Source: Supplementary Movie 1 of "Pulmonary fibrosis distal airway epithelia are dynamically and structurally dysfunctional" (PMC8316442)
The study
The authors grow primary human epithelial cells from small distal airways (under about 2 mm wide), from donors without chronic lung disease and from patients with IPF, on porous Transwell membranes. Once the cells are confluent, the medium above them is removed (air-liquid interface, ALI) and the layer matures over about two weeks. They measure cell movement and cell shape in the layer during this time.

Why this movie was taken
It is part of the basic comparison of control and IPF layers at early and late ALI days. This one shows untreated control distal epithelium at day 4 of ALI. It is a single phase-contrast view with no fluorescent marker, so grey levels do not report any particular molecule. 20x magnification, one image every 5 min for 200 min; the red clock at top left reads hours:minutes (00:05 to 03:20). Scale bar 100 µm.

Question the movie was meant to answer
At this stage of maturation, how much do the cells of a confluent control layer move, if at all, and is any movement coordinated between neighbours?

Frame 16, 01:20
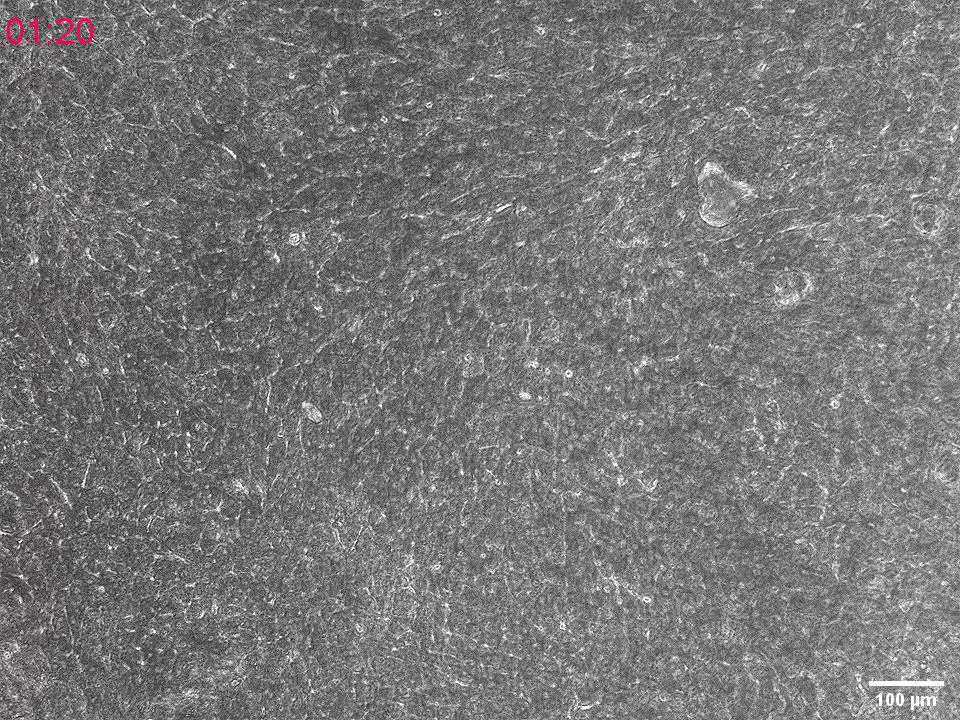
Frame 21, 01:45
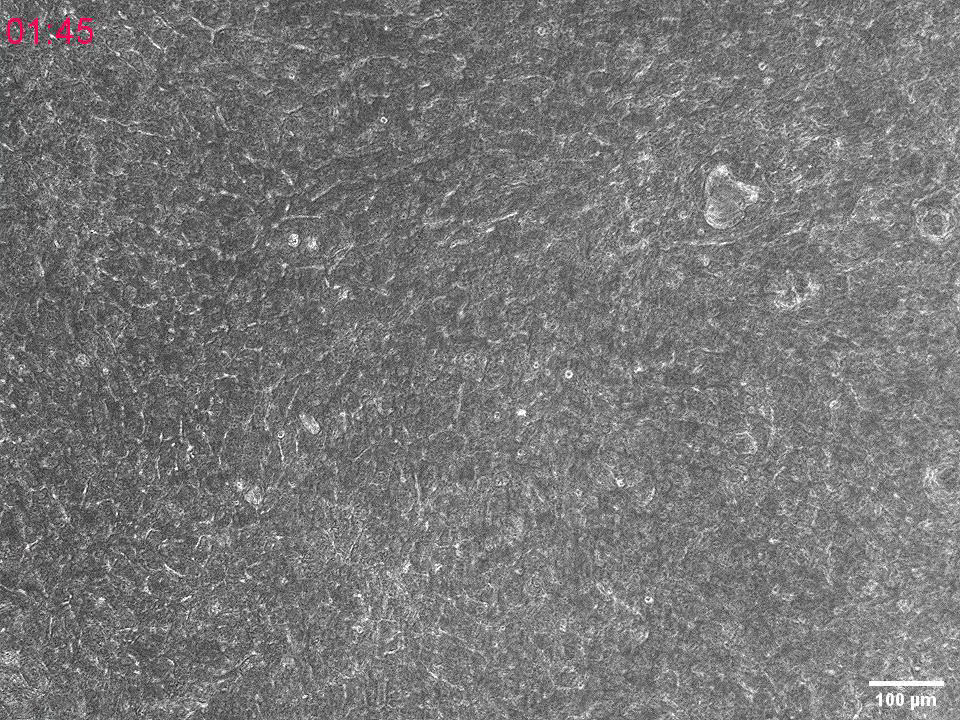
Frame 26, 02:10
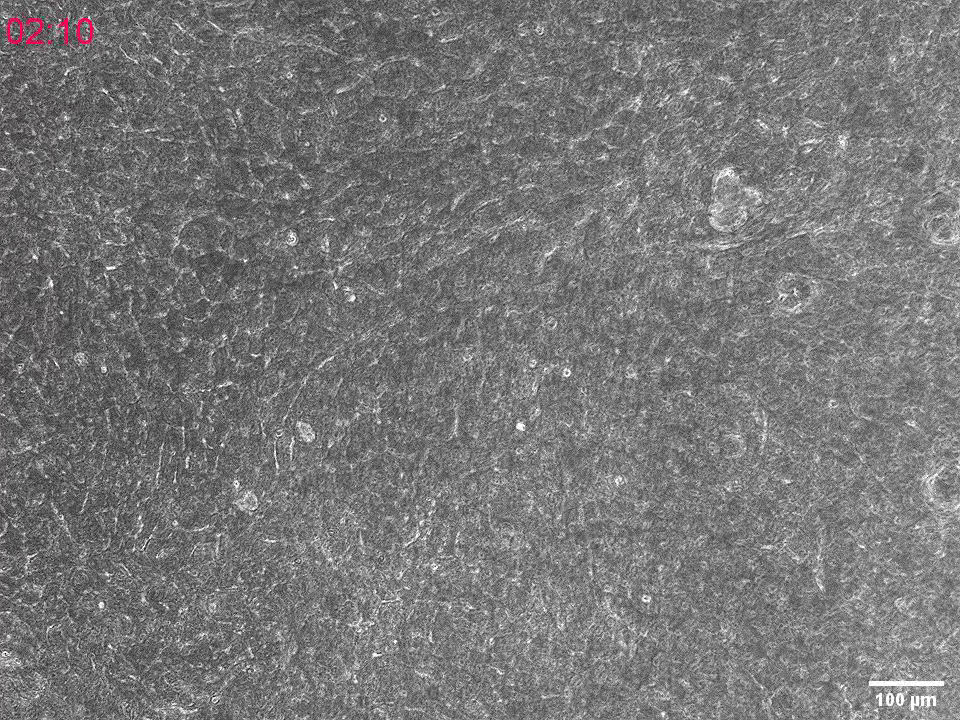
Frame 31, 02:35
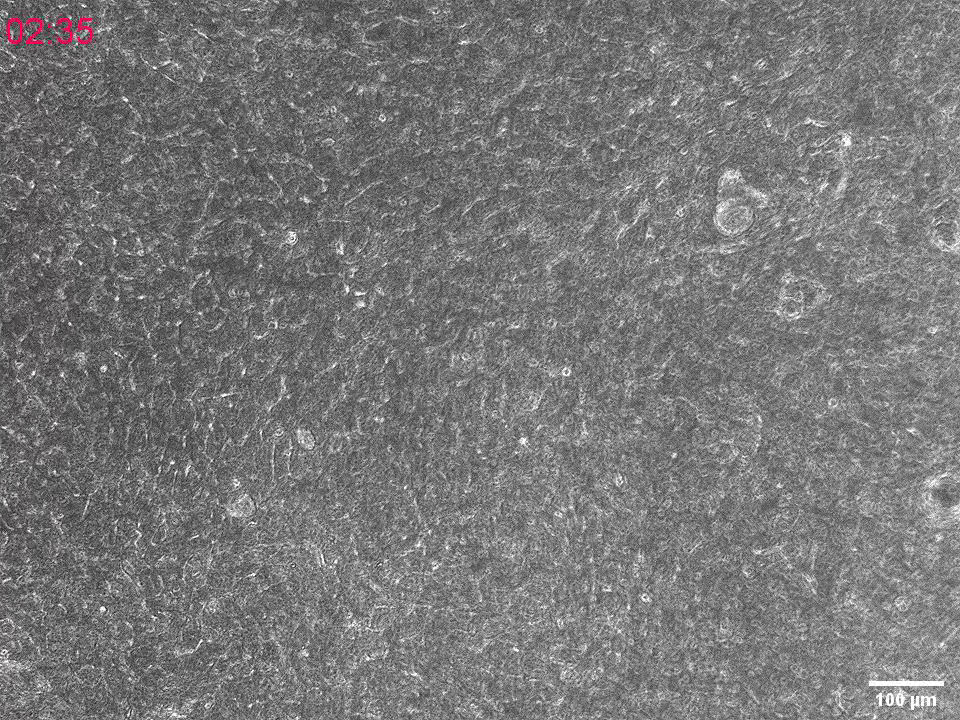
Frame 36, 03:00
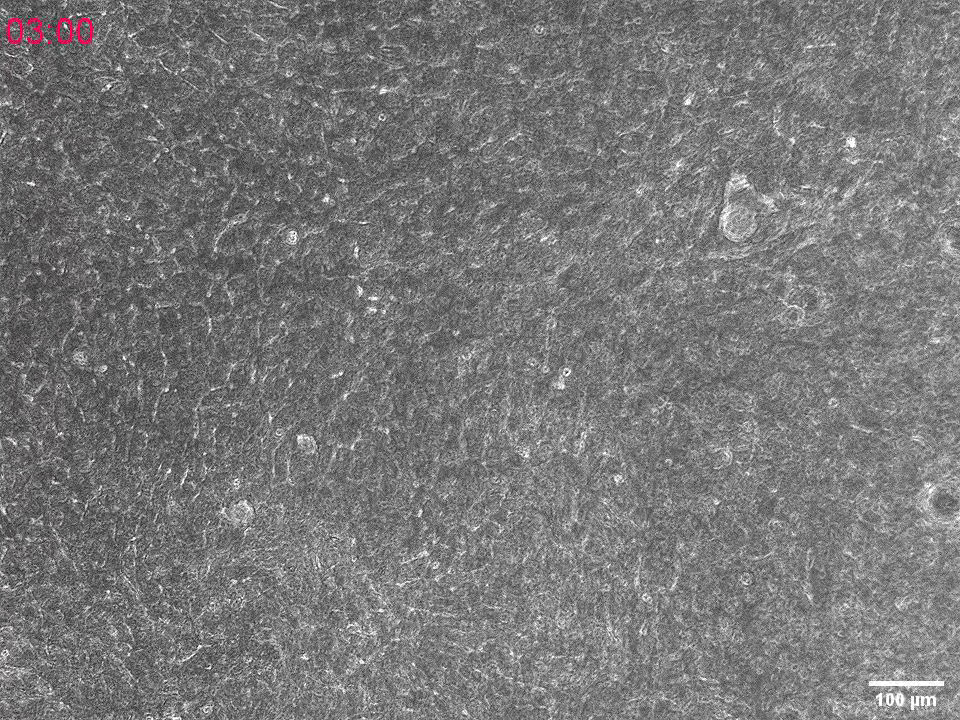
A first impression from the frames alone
A stationary body seems to hold a standing wake of paired streaks in a flowing sheet. Seen: two nearly parallel, steep streaks hang below the fixed body and stay with it for over an hour while surrounding texture flows past. Elsewhere streaks are carried along or rearranged. Inference: cells may part around an anchored obstacle and rejoin behind it, so the streaks are a standing pattern through which different cells pass, or the same cells may be held there. The notes describe fixed bodies only as references, not as objects that shape the flow.

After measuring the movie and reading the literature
Paired streaks drift past a fixed speck
Two parallel bright lines that seem to trail behind a stuck speck in a moving sheet of airway cells are carried along with the sheet past the speck, so they are not a standing wake.

What could not be tested comes first: no labelled nuclei, z-stack or designed obstacle exists, so cell identity, the depth of the ring and the cause of the streaks stay open. The case is one pair at one body.

A confluent sheet of control airway cells is flowing at day 4 of air-liquid interface. The first reader saw two steep parallel streaks below a small fixed ring for over an hour and proposed a standing wake, or cells held behind an anchored obstacle.

The ring and the pair are real. The ring hardly moves. The streaks are about 40 µm long and 19-23 µm apart. Such a lasting pair is rare: followed, it is found in 0.90 of frames, against 0.01 at random points.

But 2 of 2 streaks move. The right one is already upstream of the ring in frame 9 and passes its level at 1.8 px per frame, about 29 µm/h. The left one shifts at 1.6 px per frame over frames 17-36. The sheet nearby moves at 1.5-2.0, slowing to 1.0-1.5. A window fixed below the ring still contains a pair in 0.60 of frames, because the lines are long and slow (the reason is inference). That explains the impression from stills.

The ring does not measurably shape the flow. Cells in its column move no slower than beside it, and sideways velocities on its two sides nearly agree. Among 65 stationary bodies in moving areas of four movies, 4 had unusually strong static streaks downstream and 4 upstream; only 4 of 65 had clearly slower cells downstream. Synthetic static pairs were all detected.

Against this reading: the left streak first appears beside the ring, its lower end stalls after frame 28, and its late speed of 0.7-1.0 px per frame is at or below the nearby sheet. Template tracking also gives slower speeds, and frame-by-frame streakiness below the ring is at the 98th percentile, although its static part is only at the 69th. A weak, brief hold on one streak is therefore not excluded, but a raised patch beside it slows as well.

The simplest reading is borders of one or two elongated cells carried by the sheet; carrying is measured, cell borders are inferred. The paper reports migration and elongated cells at this stage (Fig. 1), and aligned packs are known in unjammed bronchial layers (PMC7542457). No wake was found in the text, legends and figures examined.

Verdict: the objects are real; the standing pattern is not.

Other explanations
1. Standing wake through which different cells pass. For: a pair is seen below the ring for over an hour; rare elsewhere. Against: 2 of 2 streaks move; no parting or slowing; 4 of 65 bodies exceed downstream and 4 of 65 upstream. ~0.02.
2. Same cells held by the body. For: left streak appears beside the ring and its lower end stalls late. Against: both streaks move while the ring stays; the right one comes from upstream; nearby sheet and oval slow too. ~0.03.
3. Different chance streaks in successive frames. For: texture is full of steep streaks. Against: frame-to-frame correlation 0.83-0.89; pair detected in 0.90 of frames when followed. ~0.01.
4. Fixed imaging pattern. For: static speckle exists and pulls some block matching to zero. Against: streaks move and survive static removal. ~0.01.
5. Streaks belong to the raised oval patch moving beside them (a version of being carried, not an alternative to it). For: it travels alongside. Against: not separated by any test. ~0.15.

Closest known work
PMC8316442 (source, passages opened): same layer; migration and elongated cells at day 4; no fixed body or wake found in the passages read.
PMC7542457 (passages opened; nearest opened paper): unjammed human bronchial ALI layers elongate and align into cooperative packs. Same: aligned, moving texture. Differs: proximal bronchial cells, mechanical trigger, no obstacle in the passages read.
PMC7075903 (abstract only): dense active matter model of swirl-like motion in confluent layers. PMC10151827 (abstract only): basal cell elongation in unjamming.
Four searches on epithelial flow round obstacles gave no direct match. What is left as new: nothing, since the standing pattern is not there.

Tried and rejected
- Integer block matching at lag 1 was too coarse; longer lags snapped to zero in places on static speckle. Static-removed and sub-pixel tests replaced them.
- Template tracking of line-shaped streaks gave slower values; kept as counter-evidence but not used for speed.
- The left streak's top merges with the ring in the trace and was discarded.
- Population tests: first version (20 bodies) and second (49 spots, some moving) replaced by the stationary-only version. In the last, main-movie static downstream score is 7.25, upstream 7.51, random 8.39 (p=0.44, 0.08); Supplementary Movie 4 leans the other way, 6.20 against random 4.74 (p=0.07), but upstream is similar (5.91, p=0.78).
- I dropped my earlier wording that the pair lies beside the ring 'by chance': untested.

